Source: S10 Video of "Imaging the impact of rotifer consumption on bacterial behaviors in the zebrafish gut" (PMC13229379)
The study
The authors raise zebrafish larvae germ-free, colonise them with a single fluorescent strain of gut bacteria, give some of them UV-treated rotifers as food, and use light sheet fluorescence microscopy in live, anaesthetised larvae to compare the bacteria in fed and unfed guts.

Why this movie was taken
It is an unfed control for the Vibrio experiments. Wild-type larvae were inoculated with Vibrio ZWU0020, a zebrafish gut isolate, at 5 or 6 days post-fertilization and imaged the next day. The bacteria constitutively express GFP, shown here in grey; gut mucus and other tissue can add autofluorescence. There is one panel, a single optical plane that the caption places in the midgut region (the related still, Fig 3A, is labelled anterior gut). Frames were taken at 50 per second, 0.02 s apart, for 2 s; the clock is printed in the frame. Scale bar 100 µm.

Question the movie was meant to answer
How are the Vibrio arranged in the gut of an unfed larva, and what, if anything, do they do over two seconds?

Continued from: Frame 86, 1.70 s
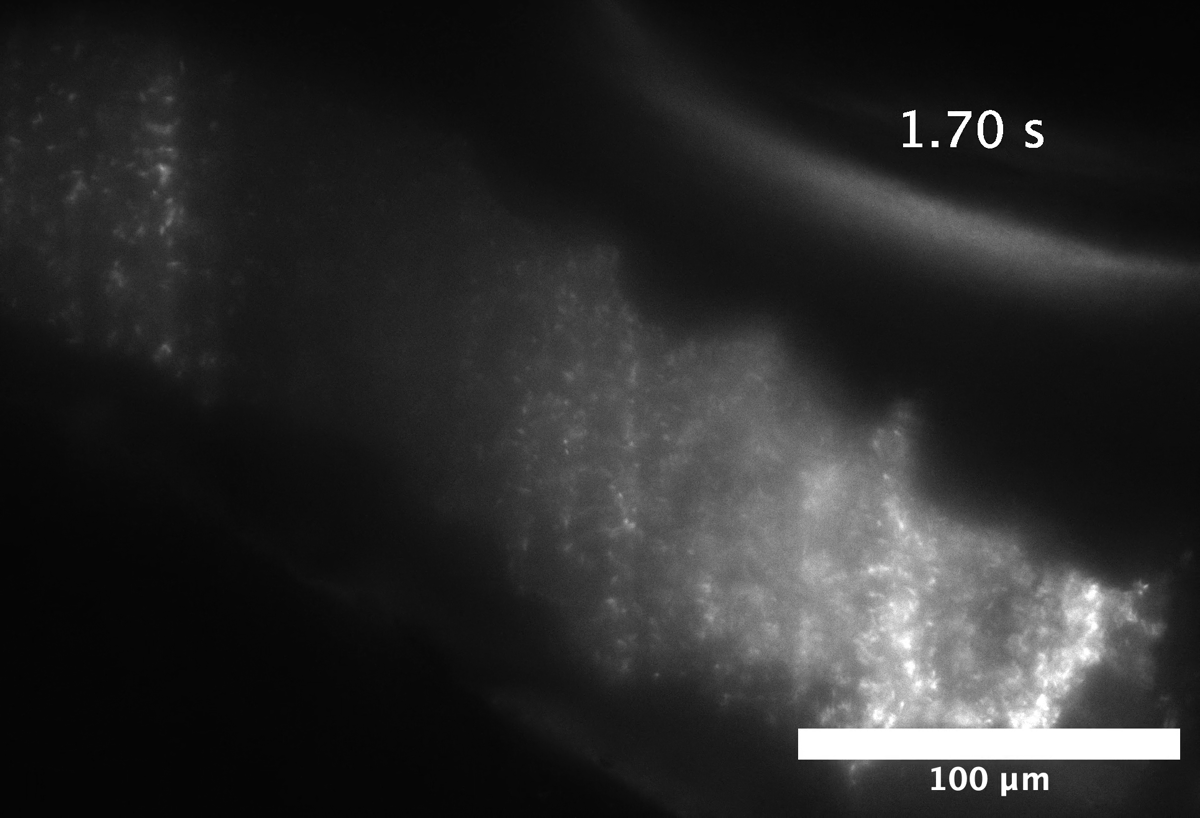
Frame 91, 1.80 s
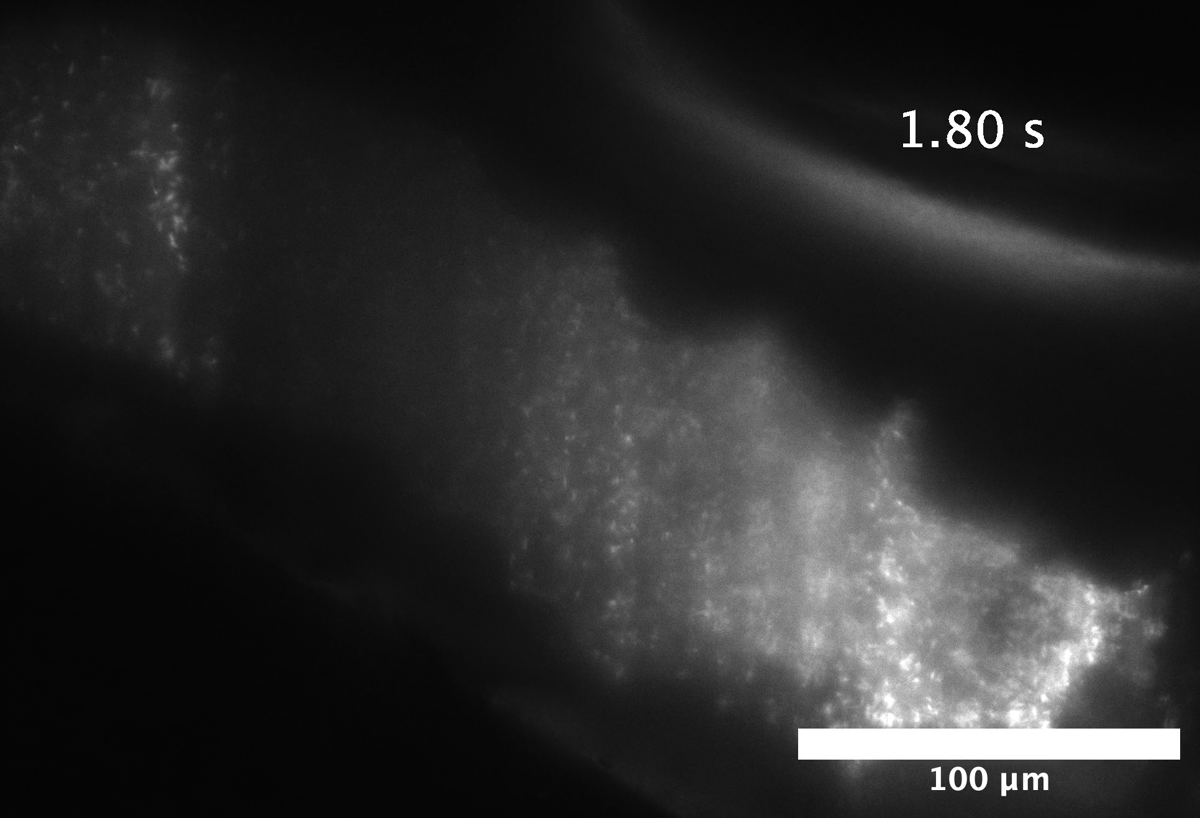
The Vibrio keep swimming in place, and cells along the far rim spread further inward. The bright, broad rim at 1.70 s breaks into specks from about 1.74 s, and by 1.76 s many fill the space between it and the dim pocket, leaving a dark crescent on the pocket's other side. By 1.80 s the dark core is compact again near its usual place. Swimmers leaving the boundary would cover those few micrometres in this time, though cells shifting in depth could look similar. The core's return again fits a fixed fold tip, with cells passing in front of it, better than a chance gap.

Beside the bright column, the soft patch nearest the folded wall lasts throughout, lengthening parallel to the illumination stripes with a straight edge, and another appears in the same stripe near the opposite margin from about 1.74 s. Several patches confined to one stripe again favour uneven light on a hazy crowd of swimmers over an aggregate.

In the column and the sparse region, rods reshuffle within the same lit strips. The gut shows no contraction or shared drift.

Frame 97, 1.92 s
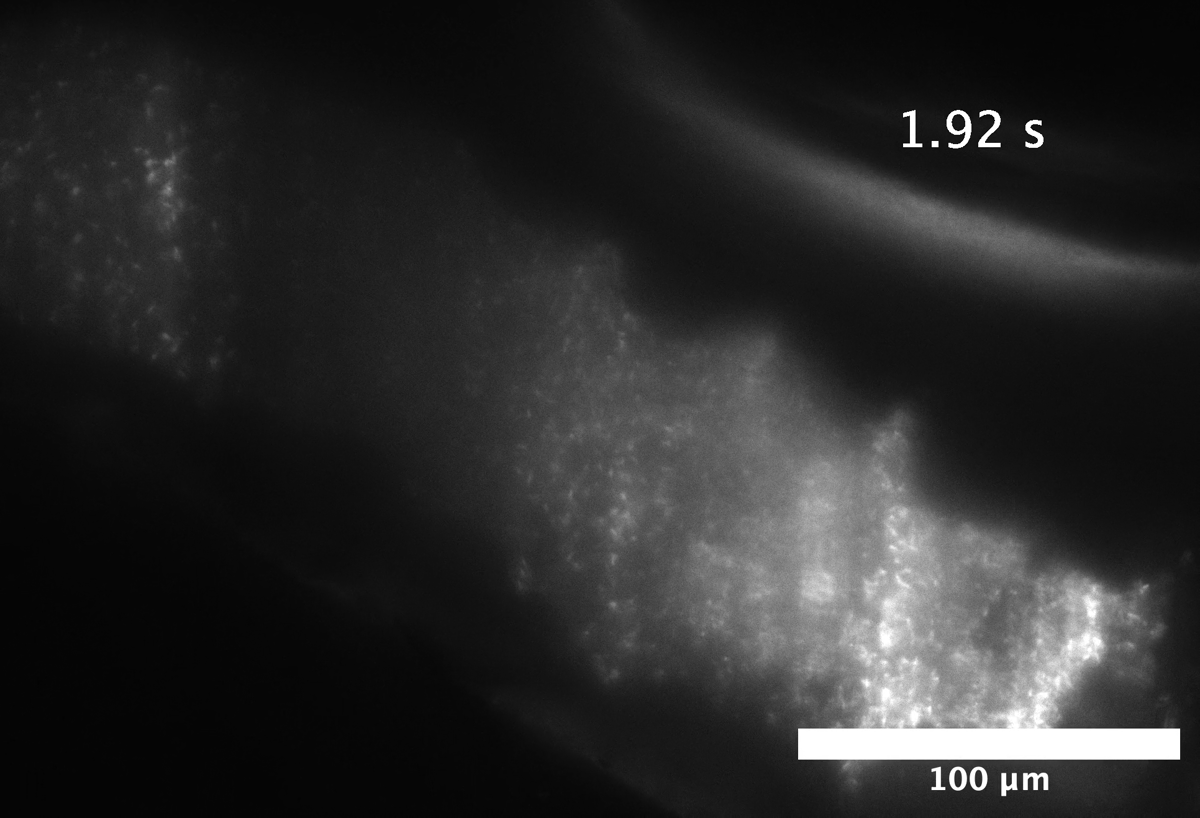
The Vibrio keep swimming and mixing in place, while another soft patch, under 10 µm across, lights up in the hazy lumen, within about 5 µm of where the first one peaked at 1.52 s. It emerges around 1.86 s, is compact by 1.88 s and remains at 1.92 s without resolved rods. Swimmers converging just out of focus could gather that fast, whereas growth of an aggregate could not; a small clump moving back into view is also possible, since the site is nearly the same. However, it lies in the same lit stripe as the other patches and has fairly straight sides, so local light probably exaggerates it.

The dim pocket stretches obliquely and is at its darkest around 1.86–1.88 s, then specks encroach and its core is smaller and fainter by 1.92 s. Cells passing in front of an out-of-focus fold tip would cover it only in part, as here.

Rods below the pointed recess form a brighter column again, within the same strip as before. The gut outline and host band still show no contraction or shared drift.

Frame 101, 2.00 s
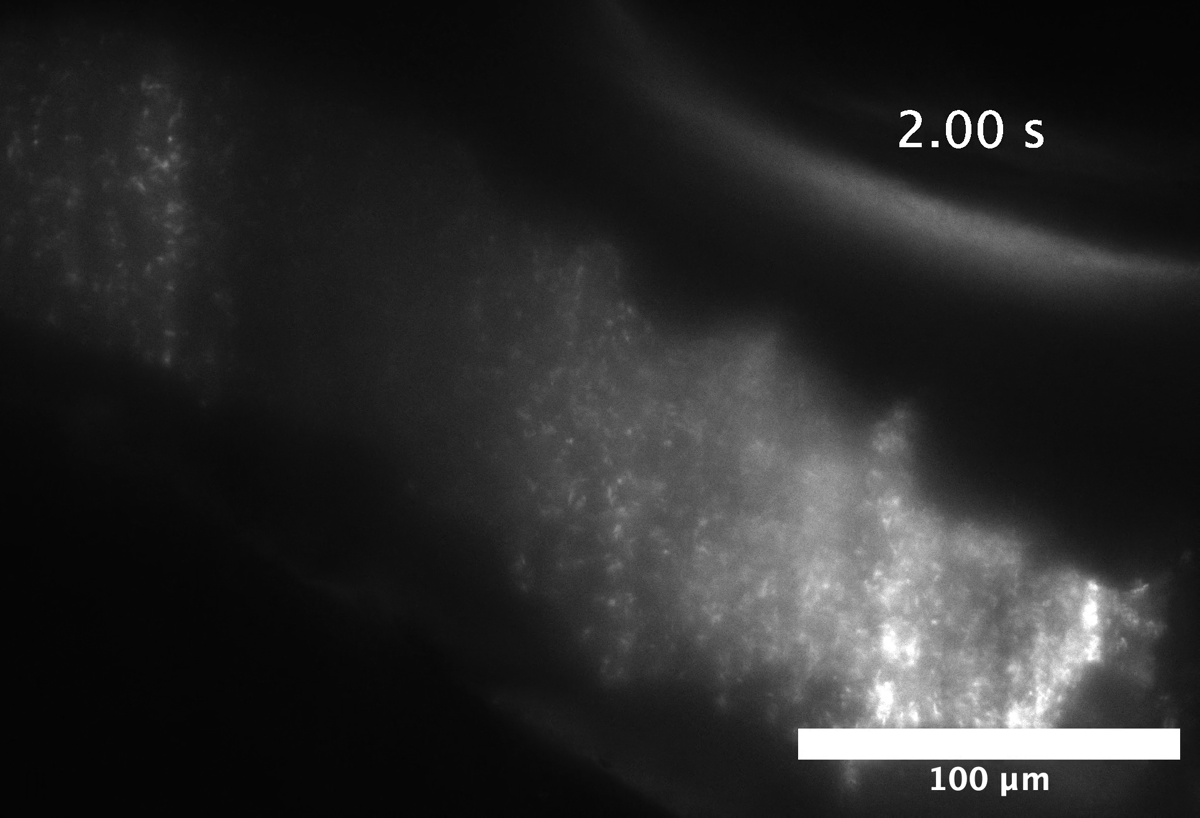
The Vibrio are still swimming and mixing in place as the movie ends. The latest soft patch is fading by 1.96 s and barely distinct at 2.00 s, so a chance gathering of out-of-focus swimmers in a lit stripe explains it better than a lasting clump. Meanwhile, cells in the column below the pointed recess merge into two bright patches, each roughly 10 µm across. Earlier groupings there dissolved quickly, so these are probably overlapping swimmers too, but the movie stops before they can be tested.

The far rim tightens again. Specks cross the dim pocket and blur its edges, but its centre is still about a fifth dimmer than its surroundings and in the same place as at the start. This is what a fold tip lying just out of focus would give, and not what a shifting gap among fast swimmers would.

Over two seconds, this unfed gut holds a dispersed, largely motile population that keeps its place, with no dominant aggregate. The gut and nearby tissue creep together by only about 2 µm, with no visible contraction and no flow carrying the cells. A few slow or attached cells are likely: in the sparse region, some specks stayed within about a micrometre for a quarter of a second or more.

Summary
The gut lumen of this unfed larva houses Vibrio ZWU0020 as a crowd of mostly separate cells, marked by constitutive GFP. Many rearrange within 0.1 s, far faster than diffusion would move them, and neighbours share no common drift, so flagellar swimming is the best explanation. The rate at which the pattern changes fits swimmers of roughly 50 µm/s. Over 2 s the population mixes but goes nowhere. The folded gut outline, the host band and the tissue on both sides of the gut creep the same way by only about 2 µm, half of it between about 0.8 and 1.1 s, which looks like a small shift of the larva; no contraction is visible.

Groupings are brief. A loop of cells in the sparse region at 0.46 s has come apart by 0.58 s, and a dense column below the pointed recess at 0.98 s thins within about 0.04 s. A few cells are slower: a long rod appears to pause, dart about 8 µm and pause again between 0.16 and 0.58 s, and a sharp speck stays within little more than a micrometre from about 0.46 to 0.86 s. At the crowded end, the bright rim of the far recess tightens and loosens repeatedly beside a dim pocket that persists throughout. Crowding appears to increase toward that end, but uneven illumination makes density, especially in the dim middle stretch, uncertain.

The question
In this unfed larva, Vibrio are arranged mainly as dispersed individuals throughout the visible lumen and into its recesses, with no dominant aggregate. Over two seconds many swim, changing neighbours while the population keeps its place. The movie answers clearly that the population is largely dispersed and motile: separate specks show at 0.00 s, and reshuffling within a nearly fixed outline shows at 0.10, 0.58, 0.98, 1.58 and 2.00 s. This agrees with earlier work on the same strain (PMC7112236). It answers only partly what fraction swims, how fast each cell goes, and whether the few slow cells are attached, because cells cross the thin optical plane and merge into haze. One larva without a fed comparison cannot show the effect of rotifers.

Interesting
1. Vibrio form a fluctuating rim along the far recess (tight at 0.66, 1.50 and 2.00 s, looser at 1.08 and 1.80 s). Its specks turn over about as fast as those in the open lumen, so swimmers may collect only briefly at the mucus-coated wall. I am moderately confident in the fluctuation, less in its cause. Comparing motility mutants, with a mucus or epithelial label and fast volumetric imaging, would test this.

2. A dim pocket about 10–15 µm across stays at one spot for the whole 2 s, about 15–30% dimmer than its surroundings, though specks cross it. In the depth series of what appears to be the same gut (S8 Video), it opens a few planes away into a round dark bulge ringed by Vibrio, so it is probably the tip of an epithelial fold just out of focus. I am fairly confident that it is fixed, moderately so that it is a fold. An epithelial membrane label imaged at several depths would settle it.

3. A thin projection beyond the rim keeps its shape and moves with the wall by about 2 µm, while nearby cells change. It may hold trapped or attached bacteria, or be autofluorescent mucus in a narrow cleft. Its persistence is fairly certain, its identity is not. Imaging uncolonised larvae and photobleaching the structure, then watching for exchange, would test this.

